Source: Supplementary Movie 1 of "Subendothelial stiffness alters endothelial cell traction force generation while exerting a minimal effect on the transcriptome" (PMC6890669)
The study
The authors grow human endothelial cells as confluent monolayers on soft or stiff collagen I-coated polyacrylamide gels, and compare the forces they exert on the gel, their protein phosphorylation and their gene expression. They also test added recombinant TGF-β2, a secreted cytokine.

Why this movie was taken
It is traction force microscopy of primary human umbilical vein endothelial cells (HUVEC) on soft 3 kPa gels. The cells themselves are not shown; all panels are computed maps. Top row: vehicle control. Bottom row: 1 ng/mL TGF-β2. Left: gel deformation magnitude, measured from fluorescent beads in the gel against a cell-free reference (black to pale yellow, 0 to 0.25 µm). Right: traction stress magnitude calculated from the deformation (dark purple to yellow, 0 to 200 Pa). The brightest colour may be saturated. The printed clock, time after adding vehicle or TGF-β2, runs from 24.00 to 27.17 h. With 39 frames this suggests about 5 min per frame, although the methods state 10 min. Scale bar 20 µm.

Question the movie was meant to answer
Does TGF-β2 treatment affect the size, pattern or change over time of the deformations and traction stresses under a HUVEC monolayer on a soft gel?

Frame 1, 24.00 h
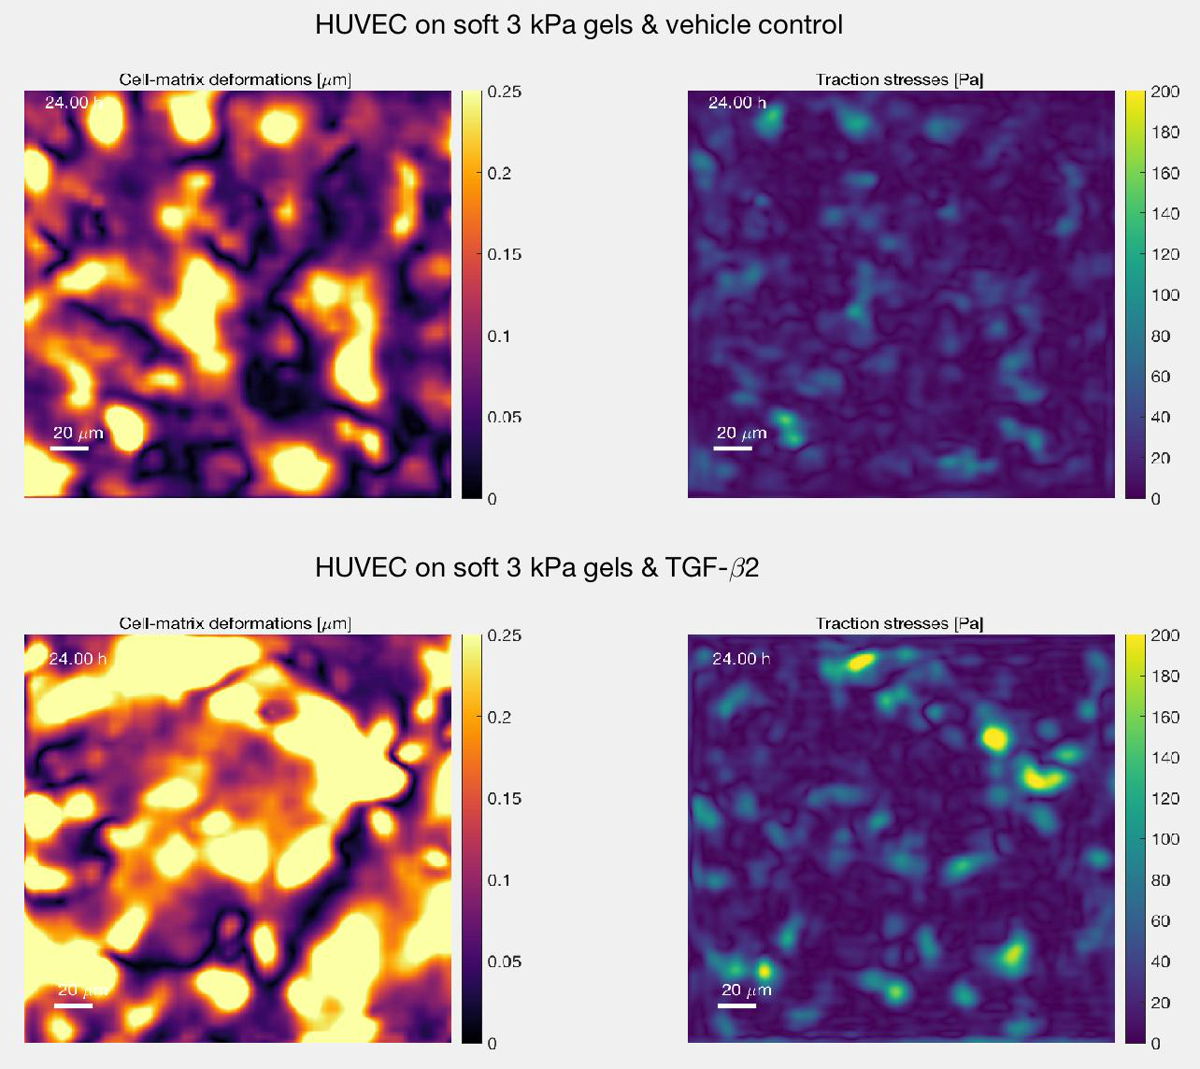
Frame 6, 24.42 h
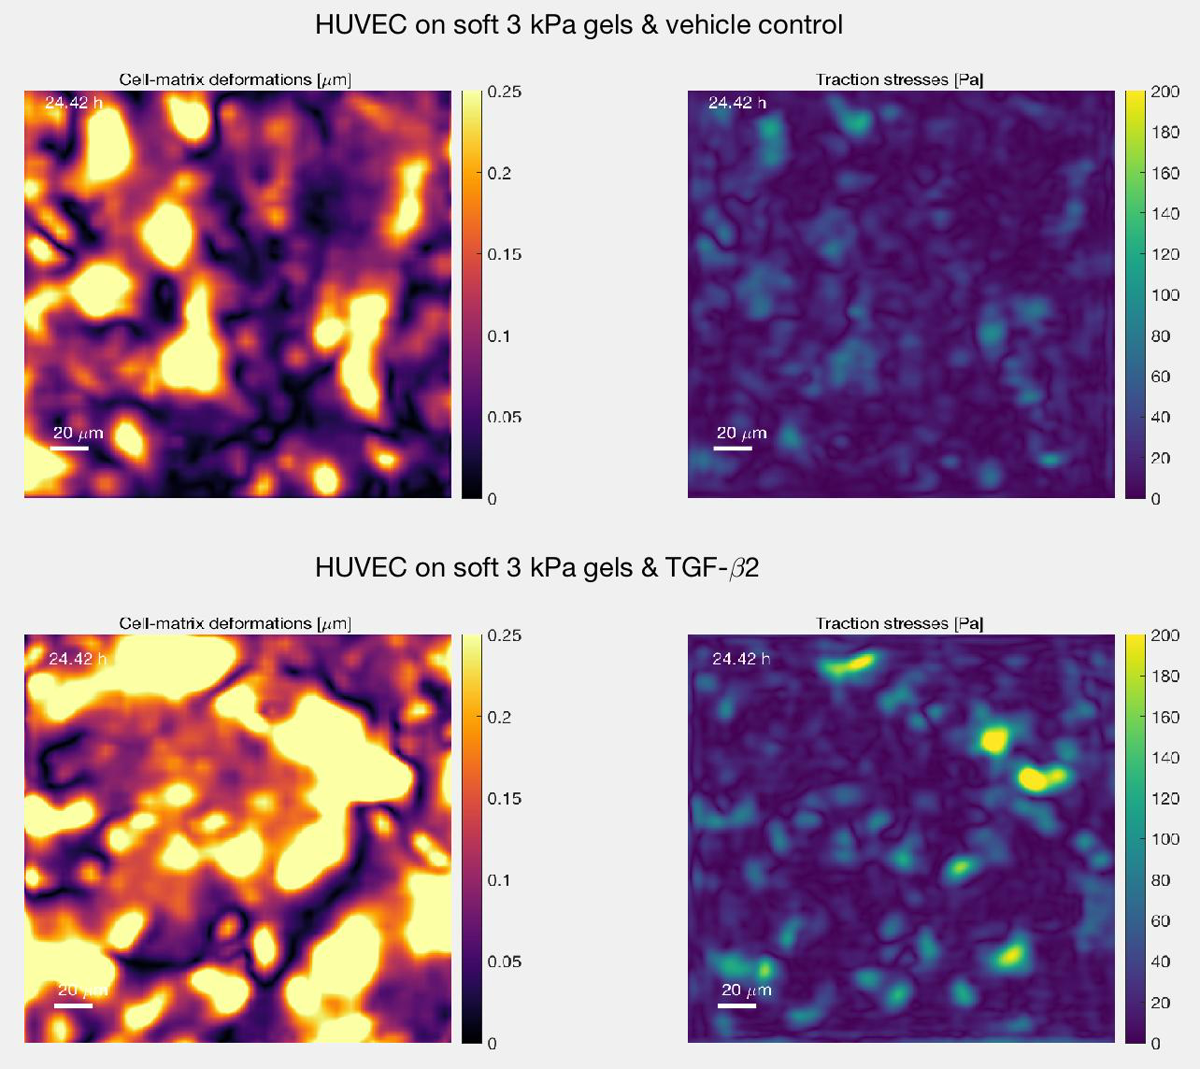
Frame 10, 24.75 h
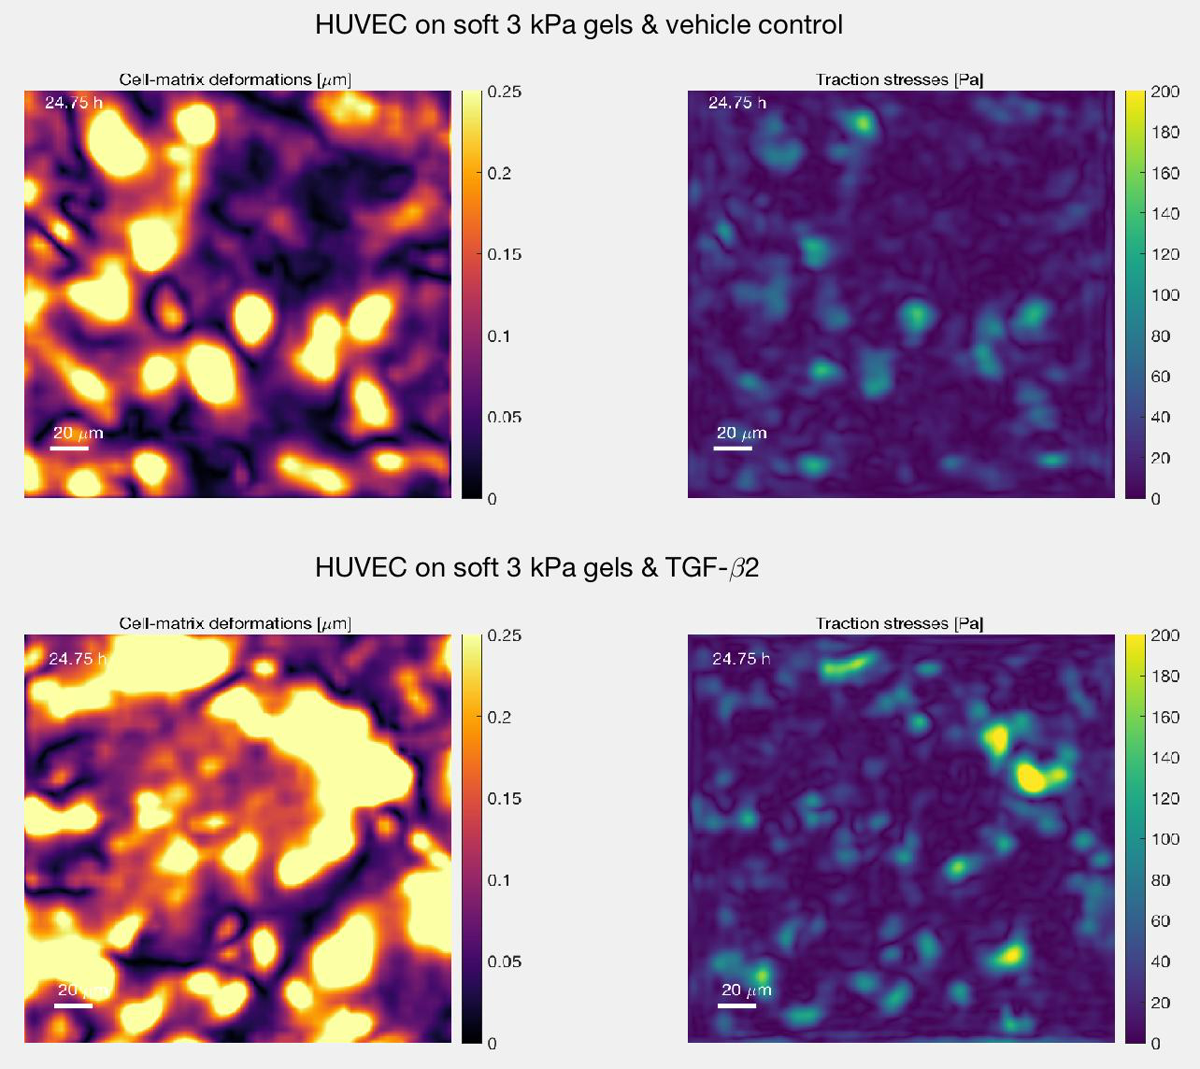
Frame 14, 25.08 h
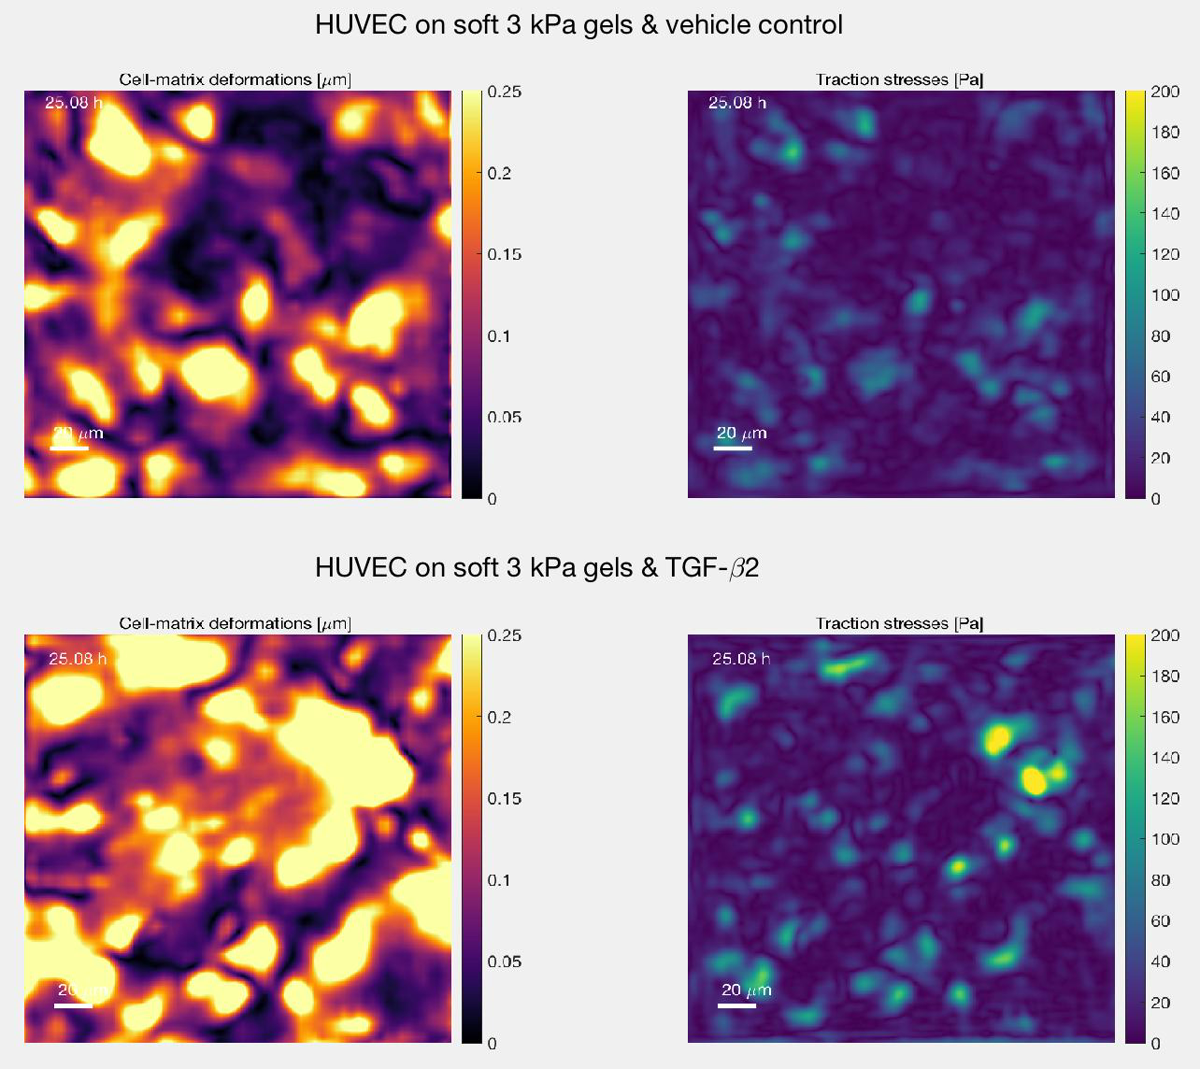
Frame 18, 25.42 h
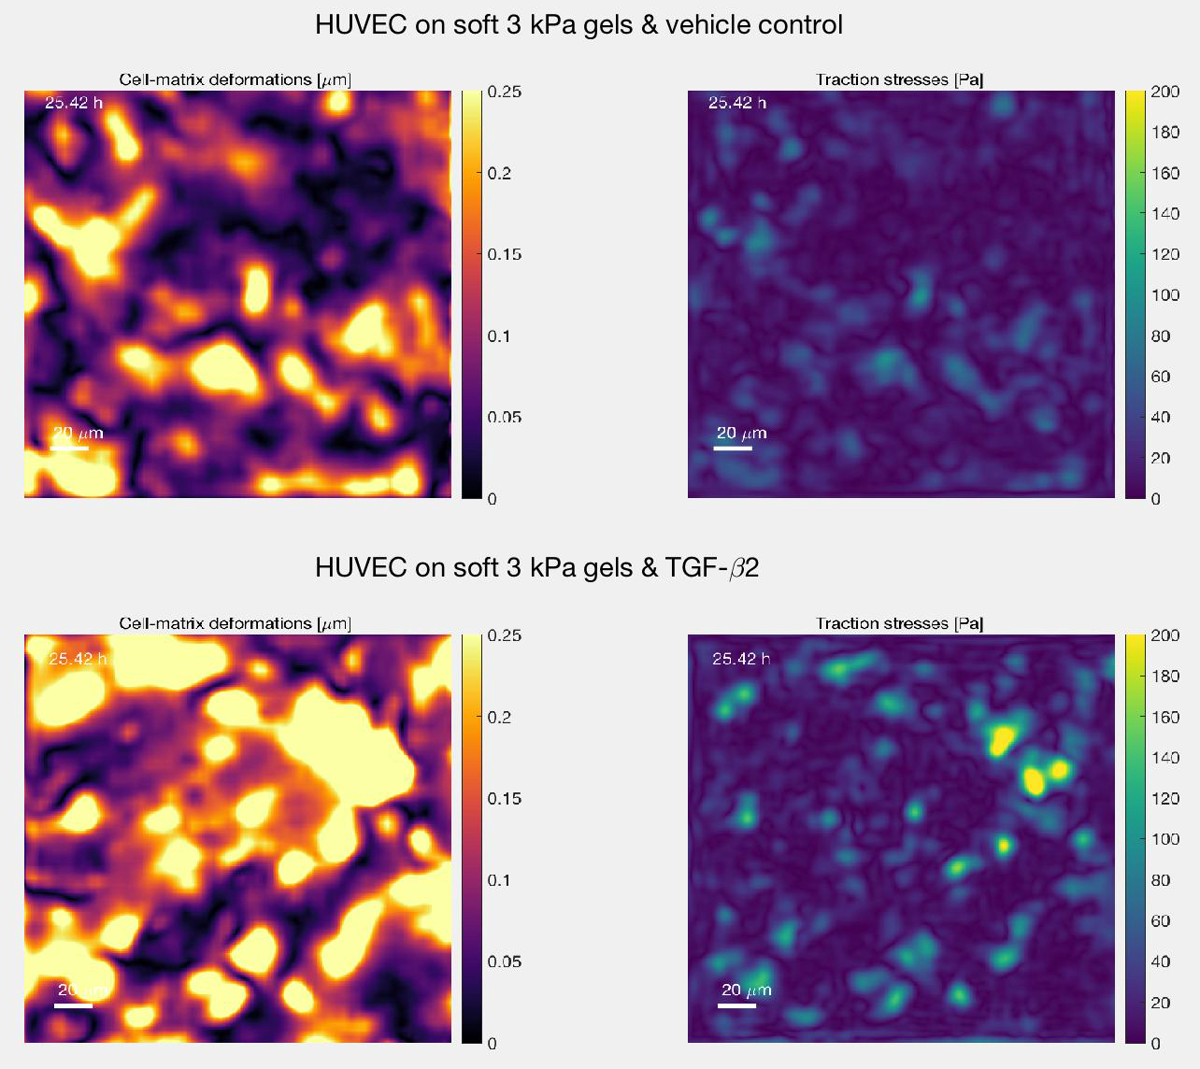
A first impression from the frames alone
Traction pattern is remembered for about an hour under TGF-β2 but largely redrawn in control. Earlier measurements in the notes: traction maps one hour apart correlate at about 0.7 with TGF-β2 and 0.14 in control, and at 0.63 without the dominant foci. The frames agree, since most control sites present at 25.08 h have gone or moved by 26.08 h. Inference: TGF-β2 may change the lifetime of force sites as well as their size. Weak tractions are noisier and would decorrelate faster, so the effect could partly be signal to noise.

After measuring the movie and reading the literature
TGF-β2 cells keep pulling in same places
In one filmed pair of soft gels, blood-vessel lining cells given TGF-β2 kept pulling at largely the same places for an hour while untreated cells had redrawn most of theirs, a slowing that the authors already report and plot.

Endothelial cells pull on their gel at small discrete patches. The first reader proposed that TGF-β2 makes these patches stay for about an hour while control cells redraw them, and worried that the weaker control pattern only looked less stable.

What could not be tested comes first. There is one soft field per condition, no cell-free noise map, and neither movie shows cells or adhesions. The one independent movie, on stiff gel, only partly agrees: deformation takes 42 min with TGF-β2 and 29 min in control to fall to r=0.6, but traction shows no difference once noise is corrected (24 v 26 min), and only 5 of 14 tiles exceed the highest control tile.

On soft gel the difference is clear in this pair. Traction maps an hour apart correlate at 0.70 with TGF-β2 and 0.12 in control; 13 of 14 TGF-β2 tiles exceed every control tile. Noise does not explain it: the control curve has no early drop, and TGF-β2 maps shrunk to control contrast and given matching noise still correlate at 0.63. Nor does strength alone: among sites of 50-110 Pa, 42 of 95 keep half their excess stress after an hour with TGF-β2, against 7 of 64 in control. The memory is partial, since 53 of 95 do not. Equal clipping and whole-field or local shifts do not restore the control pattern, although at 30 min local shifts help control slightly beyond chance (0.55 v 0.45), a sign of some movement.

The source paper already reports this. Its text says cells are "less dynamic" with TGF-β2 because deformation-map correlation falls faster in controls. Supplementary Fig. S12 plots the time to fall below 0.6 in four experiments, with soft medians near 15 and 29 min, marked significant on soft and stiff gels. The authors' replicates, not this movie, are the ground for attributing the difference to treatment. The TGF-β2 field shown, at 111 min, lies about twice beyond their maximum, so it is an extreme example or was measured differently; the 5 min clock against the stated 10 min interval adds doubt about absolute times.

Whether adhesions live longer or cells simply move less is untested. More F-actin and phosphorylated myosin (Fig. 7) fit a more contractile layer, while slightly more nuclei in TGF-β2 soft fields (S13) allow a crowding effect. The nearest other paper opened (PMC13731646) links slower endothelial cells with traction that rises through TGF-β1, under flow. What remains new is the matched-strength check on one pair of fields. The finding is right as an observation, already published, and of low interest.

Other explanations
1. Signal to noise, 0.05 for the soft pair: the noise-addition and matched-site tests go against it. On stiff gel it explains the apparent traction gap: raw 21 v 5 min becomes 24 v 26 min.
2. Saturated display, under 0.05: equal clipping leaves 0.17 for control.
3. Rigid drift or local translation, under 0.1: whole-field shift lifts control at 1 h only from 0.14 to 0.24. Local shifts up to about 15 µm give 0.48, equal to the 0.48 obtained from unrelated windows; at 30 min 0.55 v null 0.45, so some local movement exists.
4. Static reference-image error raising TGF-β2 persistence, about 0.1 as a partial contributor: correlation falls continuously to 0.34 at 190 min and foci come and go. Not testable without the reference.
5. Field choice, about 0.2 as source of much of the size: one pair, and 111 min is about twice the S12 maximum (about 52 min).
6. Less cell movement or reshaping instead of longer-lived adhesions, about even odds. Linked peaks have net speeds of 2.1-2.4 µm/h with TGF-β2 and 2.9-6.1 in control, but few control peaks can be followed.
7. Higher cell density slowing the TGF-β2 layer, about 0.1: S13, titled similar density, has soft HUVEC medians near 35 (control) and 41 (TGF-β2) nuclei per field. Not testable in the movie.

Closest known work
PMC6890669 (source, opened; supplement): same cells, gels, dose and correlation-decay measure. Left as new: only the matched-strength comparison and noise test on one soft pair.
PMC13731646 (opened in passages): microvascular endothelial monolayers under shear gradients slow down while traction rises, the rise depending on TGF-β1. Same: traction up with slower cells. Differs: flow, TGF-β1, other cells, and no map-correlation time in the passages read.
PMC8112686 (not opened; search result only): traction v zyxin kinetics on gels; no TGF-β2 in the opening shown.

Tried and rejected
Subtracting the time-mean map forces negative long-lag correlation in every field and says nothing about lifetime. First colourbar inversion fitted stiff deformation badly (residual about 18) and was replaced. Results that went against the reading: stiff 160-201 Pa peaks retained more in control (0.45, n=52 peak-frames) than with TGF-β2 (0.26, n=1217), though these are near saturation; stiff 110-160 Pa retained 0.23 v 0.26; stiff tiles 5 of 14. Soft 30-50 Pa TGF-β2 retention rises from 0.55 at 1 h to 0.72 at 2 h, so weak-peak retention is unreliable and was not used; nor were stiff TGF-β2 peaks below 110 Pa, which are near the field mean. Peak-frame counts in a check repeat the same sites; the counts in a check replace them, but a lasting site can still appear at more than one of the three start times.

